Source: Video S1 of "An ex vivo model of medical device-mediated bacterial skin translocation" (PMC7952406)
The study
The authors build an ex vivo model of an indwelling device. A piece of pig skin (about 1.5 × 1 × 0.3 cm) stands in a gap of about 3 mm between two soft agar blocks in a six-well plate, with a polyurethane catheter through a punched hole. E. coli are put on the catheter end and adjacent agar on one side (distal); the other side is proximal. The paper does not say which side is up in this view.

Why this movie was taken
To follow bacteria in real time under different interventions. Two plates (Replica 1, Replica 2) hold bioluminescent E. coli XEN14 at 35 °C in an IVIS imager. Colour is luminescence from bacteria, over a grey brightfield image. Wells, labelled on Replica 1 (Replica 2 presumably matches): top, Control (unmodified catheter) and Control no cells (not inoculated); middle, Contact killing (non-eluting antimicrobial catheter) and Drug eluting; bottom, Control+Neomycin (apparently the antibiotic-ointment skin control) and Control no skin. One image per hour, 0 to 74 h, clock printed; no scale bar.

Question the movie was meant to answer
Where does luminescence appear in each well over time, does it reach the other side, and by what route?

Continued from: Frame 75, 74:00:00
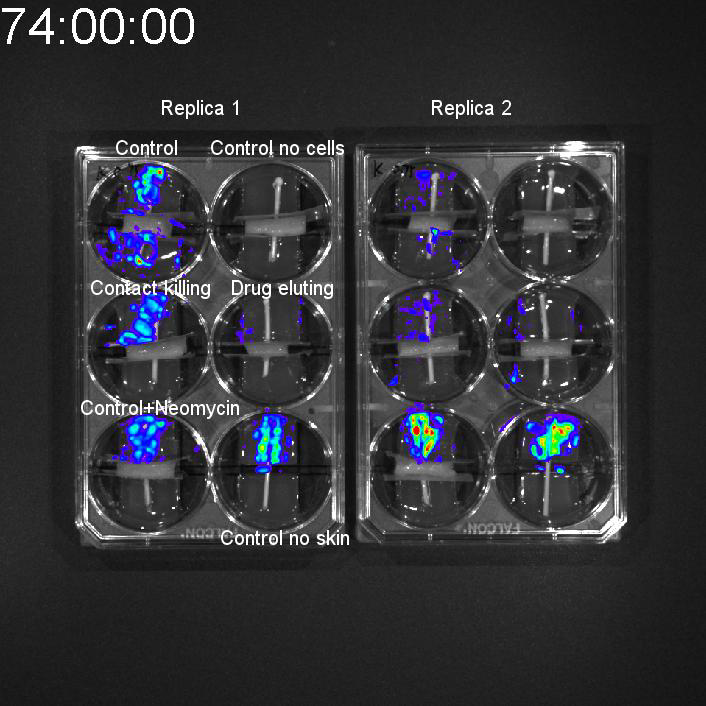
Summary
*E. coli* carrying a lux operon emit light while metabolically active, so the movie maps active populations around each catheter. Colour is probably scaled to the brightest cells in each image, so where cells appear is firmer than how bright they become. Neomycin and no-skin wells glow from 0 h; Control and contact-killing wells become sustained from about 5 h, as small inocula probably outgrow the detection limit. The cells then spread on distal agar. Controls show proximal footholds at the catheter exit by 9–10 h. In Replica 1 a second focus appears at the skin's end at 14–15 h, and both expand and join at 20–24 h; in Replica 2 the foothold extends along the proximal catheter by 31 h. The Replica 2 contact-killing well gains a proximal-wall outpost at about 25 h, with a faint track up the block's side to the skin at 57–60 h; Replica 1 shows no crossing. Drug-eluting catheters stay dark, with faint edge signals only. Neomycin and no-skin populations remain active without colonising proximal agar. From about 36 h, first the Replica 2 Control and later its contact-killing population fade distally relative to other wells, probably through depletion or drying. The uninoculated wells stay dark.

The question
Partly answered. Where and when light appears is clear: both Controls cross (17, 44, 74 h), one contact-killing well probably does (44, 50 h), and neither neomycin nor no-skin well colonises proximal agar (74 h). The Replica 2 drug-eluting proximal signal, present from 17 h, is unresolved. The route is inferred. Together, failure without skin and failure with neomycin-treated skin support skin-associated migration; a catheter alone is insufficient here. In an agar channel model that encloses the catheter, *E. coli* travelled its whole length in 24–48 h (PMC11353059), so a continuous moist path may be what the bare gap lacks. Replica 2's Control foothold at the exit suggests the hole; Replica 1's first spot is also at the exit, but its brighter focus at the skin's end, like the contact-killing outpost, suggests passage around the skin. Cells inside the hole cannot be seen, and unequal starting signals and two replicates limit comparison.

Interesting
1. Without skin, active cells sit at the gap edge by 44 h and form patches within it by 74 h, one at the far side in Replica 2 from about 71 h, yet never visibly colonise beyond. Skin may supply a continuous wet film or nutrients. Moderately confident; test with a moist inert membrane, dried skin, and non-motile mutants.

2. Distal activity fades in the Replica 2 Control and contact-killing wells while neomycin and no-skin populations stay bright in the same images. The catheter near the skin also darkens in both catheter types. Local depletion, low oxygen, drying or cell loss could explain this; the photograph behind the light is not renewed, so drying is invisible, and the cause is uncertain. Compare viable counts with calibrated light on one fixed scale, measure oxygen and moisture, and add fresh medium.

3. Drug-eluting wells keep faint block-edge signals absent from the uninoculated wells. A proximal focus in Replica 2 brightens at about 51 h, when most wells look fainter, and stays brighter to 74 h, although other edges fragment. Survivors at low drug concentration are possible, but scatter remains; low confidence. Culture these edges, measure drug there, and image an uninoculated drug-eluting well.

